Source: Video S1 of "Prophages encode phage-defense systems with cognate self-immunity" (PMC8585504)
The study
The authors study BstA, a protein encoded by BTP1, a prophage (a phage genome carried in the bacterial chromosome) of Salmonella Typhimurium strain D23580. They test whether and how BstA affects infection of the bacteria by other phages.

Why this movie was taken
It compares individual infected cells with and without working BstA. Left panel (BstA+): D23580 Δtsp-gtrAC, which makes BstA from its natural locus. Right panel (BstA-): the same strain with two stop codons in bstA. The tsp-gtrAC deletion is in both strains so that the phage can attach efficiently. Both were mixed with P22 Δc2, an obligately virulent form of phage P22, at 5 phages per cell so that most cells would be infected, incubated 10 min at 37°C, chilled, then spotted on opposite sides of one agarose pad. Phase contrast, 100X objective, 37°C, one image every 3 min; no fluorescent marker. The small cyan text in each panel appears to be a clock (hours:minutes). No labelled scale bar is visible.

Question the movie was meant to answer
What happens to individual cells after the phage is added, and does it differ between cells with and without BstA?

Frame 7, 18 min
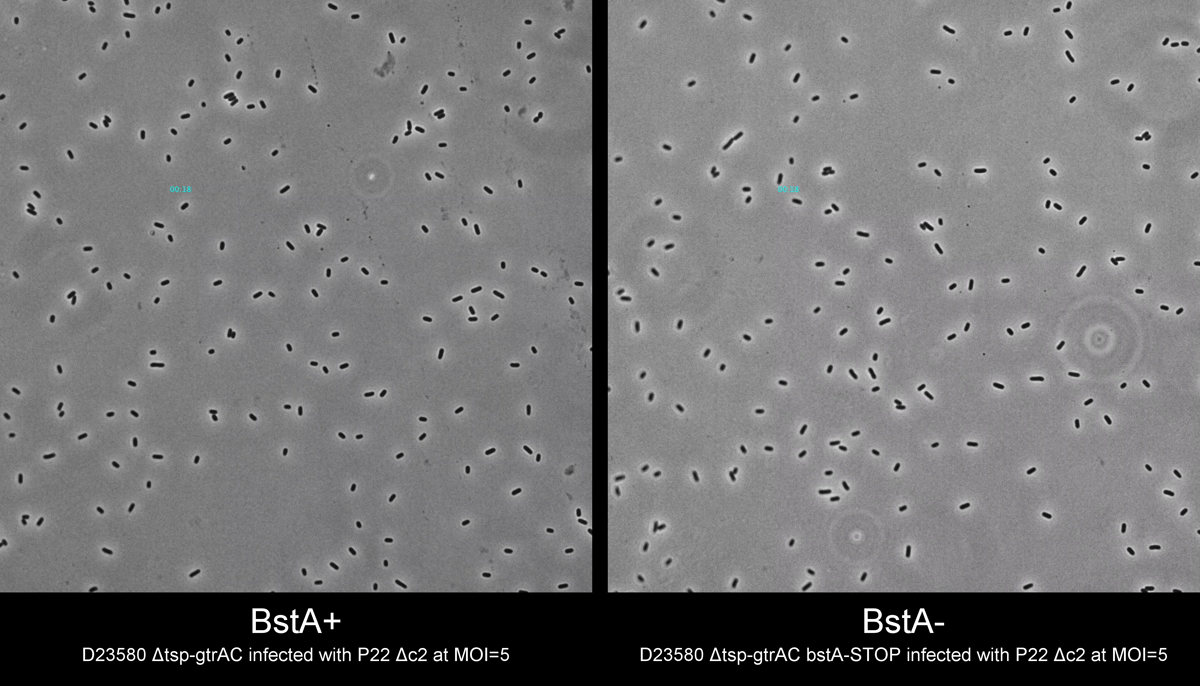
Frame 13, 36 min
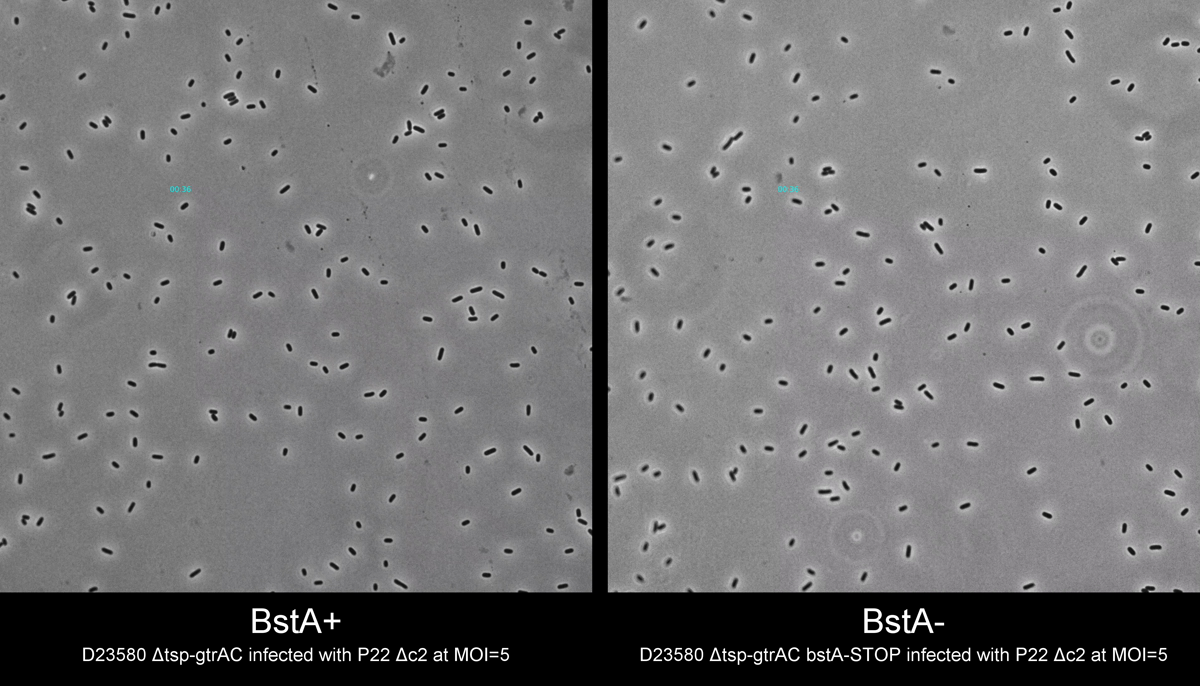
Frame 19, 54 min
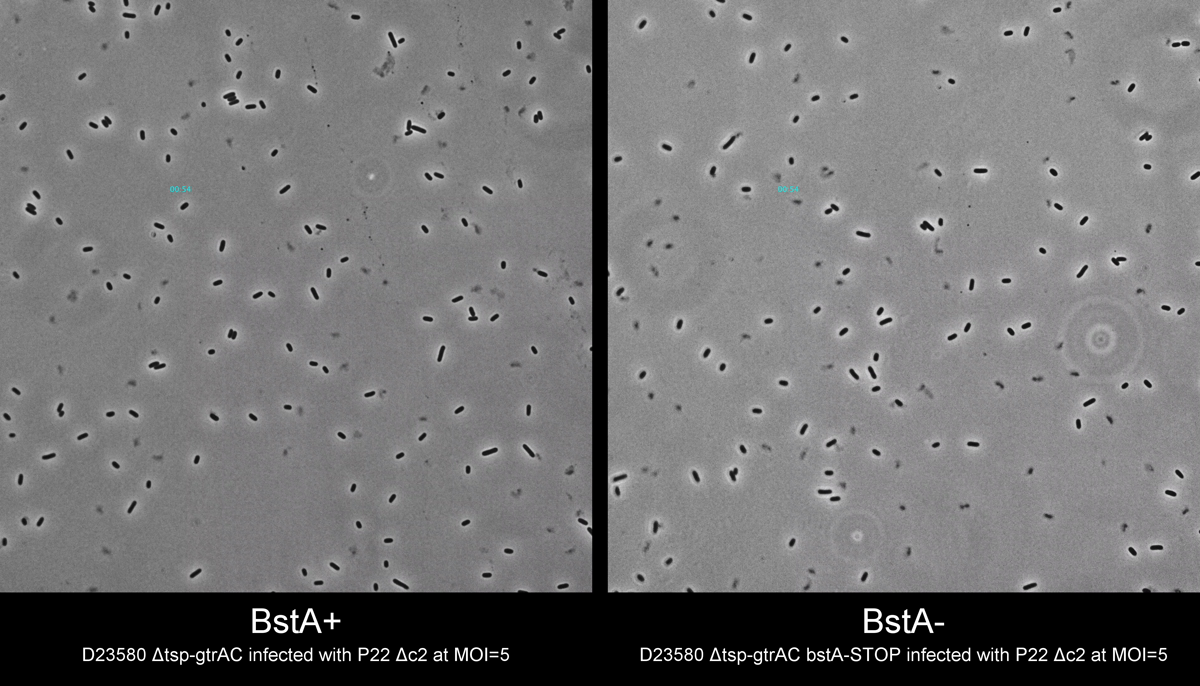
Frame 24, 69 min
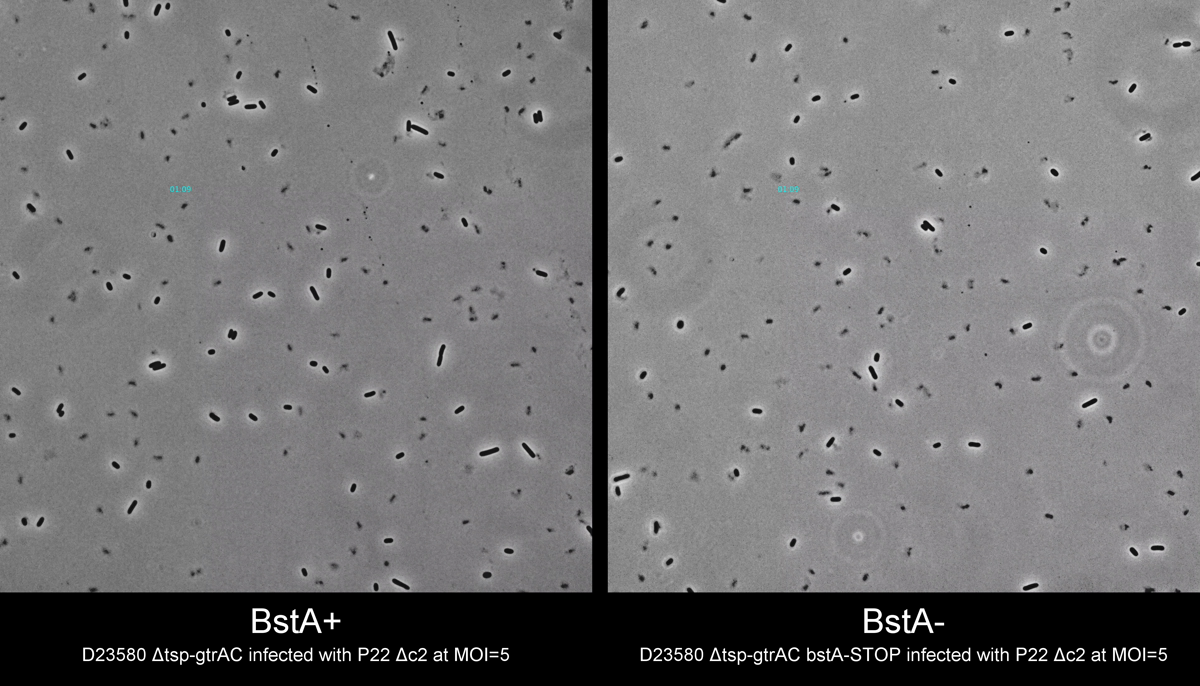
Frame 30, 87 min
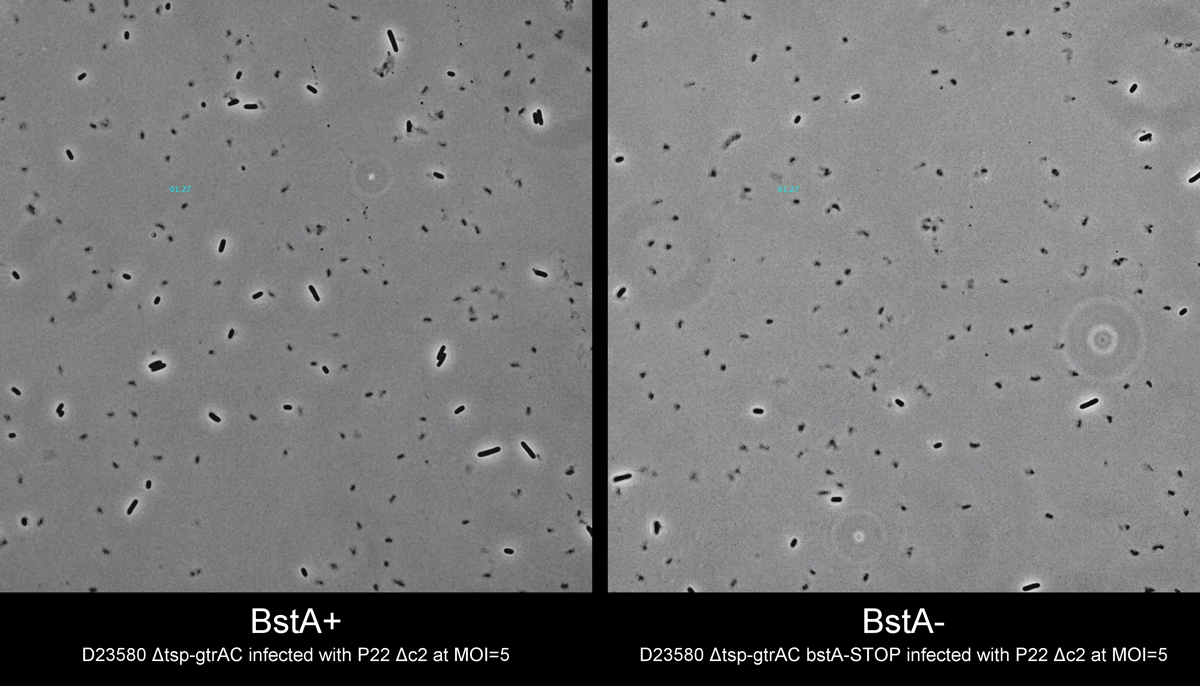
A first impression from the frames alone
Near-normal lysis timing with BstA raises the question of whose lysis genes kill the cells: P22's or a resident prophage's. Seen: the main wave has similar shape in both strains, with half the cells burst by about 57 min (BstA-) and 63 min (BstA+). The notes inferred that P22 late genes are expressed despite BstA, but the frames do not show which phage supplies holin and endolysin. Established: P22 encodes an antirepressor (Ant) that can inactivate repressors of related prophages, and both strains carry BTP1. Inference: infection may derepress BTP1 or another resident prophage, whose lysis genes could empty BstA+ cells even if P22 development is blocked. The simpler alternative is that P22 late genes are still transcribed from few genome copies. The first explanation would mean the resident prophage helps carry out the suicide.

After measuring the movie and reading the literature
Cells burst even without resident viruses
Infected Salmonella burst on nearly the same schedule with or without the BstA defence protein, and four of four early-infected cells followed in a strain stripped of resident viruses also burst, so a resident virus is not needed, although which genes do the bursting was not tested.

BstA, a defence protein made by the prophage BTP1, stops invading P22 from multiplying, yet the infected cell still bursts. The first reader asked whether P22's lysis genes or those of a resident prophage do the bursting.

What was not tested comes first. No movie here uses P22 without its lysis genes or ant, measures late transcripts, or compares cured and BTP1-carrying cells on one pad. Which lysis proteins act is therefore inference.

The timing itself is seen. In Video S1, 148 of 156 BstA+ and 136 of 140 BstA- objects burst by 144 min, half of them by 66 and 57 min; 28 of 28 sampled calls were true bursts. BstA+ cells are slightly later: medians differ by 7.5 min (95% interval 0-12) and 31% against 19% burst after 72 min. With one field per strain, this cannot be credited to BstA.

Whether a resident prophage is needed is answered by Video S4, where the host is cured of all prophages and makes BstA-sfGFP. Four of four cells with early P22 DNA spots burst; the first in each pair did so about 50 min after its spot, one took about 98 min. Cells that gained spots late had not burst when the movie ended. In the right pair the spots stay small and both cells burst; in the centre pair a spot saturates, so replication may not have been blocked there. The authors draw the same conclusion, that native prophage induction is ruled out (Fig S3D). Fig S5B also shows prophage-free cells bursting, but with aba present, so it does not count. In Video S3, with prophages present, 10 of 11 P22-infected cells burst and one with a focus did not. I could not score Video S2.

Two facts weaken the prophage idea further: BTP1 and P22 immunity regions lack significant homology, and mass BTP1 replication would supply aba, which rescues P22 in trans, yet P22 yield was below one-fold. The last step is my inference.

I put P22's own lysis genes at about 80% as main cause, a resident prophage at 5%, active killing by BstA at 7%, and leaky replication at 6%. A related case fits: IbfA lowers a P22-like phage's holin and lysozyme transcripts, and lysis is scarcely seen.

The paper already states the similar timing and the puzzle of too few templates. What I add is a per-cell lysis curve and a small unexplained lag.

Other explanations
1. Infection (P22 Ant) wakes BTP1 or another prophage, whose lysis genes kill BstA+ cells. As the main cause in Video S1, about 5%. FOR: Ant acts on repressors of phages L, lambda and 21; BTP1 is P22-like and spontaneously lyses about 0.2% of cells. AGAINST: 4 of 4 early-focus prophage-free cells lyse; BTP1 and P22 immunity regions have no significant nucleotide homology; replicating aba DNA rescues P22 in trans (Fig S5A), so mass BTP1 induction should have allowed P22 growth, yet yield was <1-fold (my inference, depends on timing). Needed test, not run: cured versus BTP1-carrying BstA+ cells, P22 without ant.
2. BstA actively triggers lysis. About 7%. FOR: left open by the authors. AGAINST: BstA+ cells do not lyse earlier. Needed test, not run: P22 lysis mutant with BstA.
3. Incomplete block, with some cells replicating P22 first. About 6%. FOR: bright saturating ParB focus in one pair of two. AGAINST: <1-fold yield, no amplification on the blot.
4. Lysis from without. About 2%. AGAINST: 0 of 296 objects step before 33 min; P22-lysogen control survives at about 80%, with a wide error bar.

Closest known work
Nearest: PMC8585504 (opened): same movie, same timing remark, same prophage question, already answered with cured cells. Left as new: only a per-cell lysis curve and a lag of about 7.5 min that may be a pad or field effect.
PMC3121763 (opened): Salmonella antirepressors induce other prophages, P22 Ant acts on other repressors; no BTP1 or BstA test in the passages read.
PMC5322425 (opened): D23580 prophages; BTP1 spontaneous lysis; Gifsy-1, Gifsy-2 and ST64B inactivated; no P22-triggered induction in the passages read.
PMC12111858 (opened): IbfA aborts the P22-like UAB_Phi20; ant rises, holin and lysozyme transcripts fall, barely any lysis. Different host and defence; it fits phage late genes driving lysis.
PMC10884400 (not opened, abstract only): Tab blocks tail assembly while the phage cycle and death proceed.

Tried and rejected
Object and dark-pixel counts: ghosts stay dark and counts rebound. Fixed threshold on contrast: undercounts, 60-67% lysed. Single-step detection kept and checked by eye. Cell size versus lysis time: rho -0.09 and -0.02, not significant. Primary lysis in Video S2: detector failed, since the montages show growing microcolonies and fading non-growing cells rather than bursts, so no result. Fig S5B as a second prophage-free test: rejected because aba suppresses BstA there. Searches for P22-triggered BTP1 induction or later work on how BstA cells lyse: no direct study found in PubMed Central titles and abstracts.

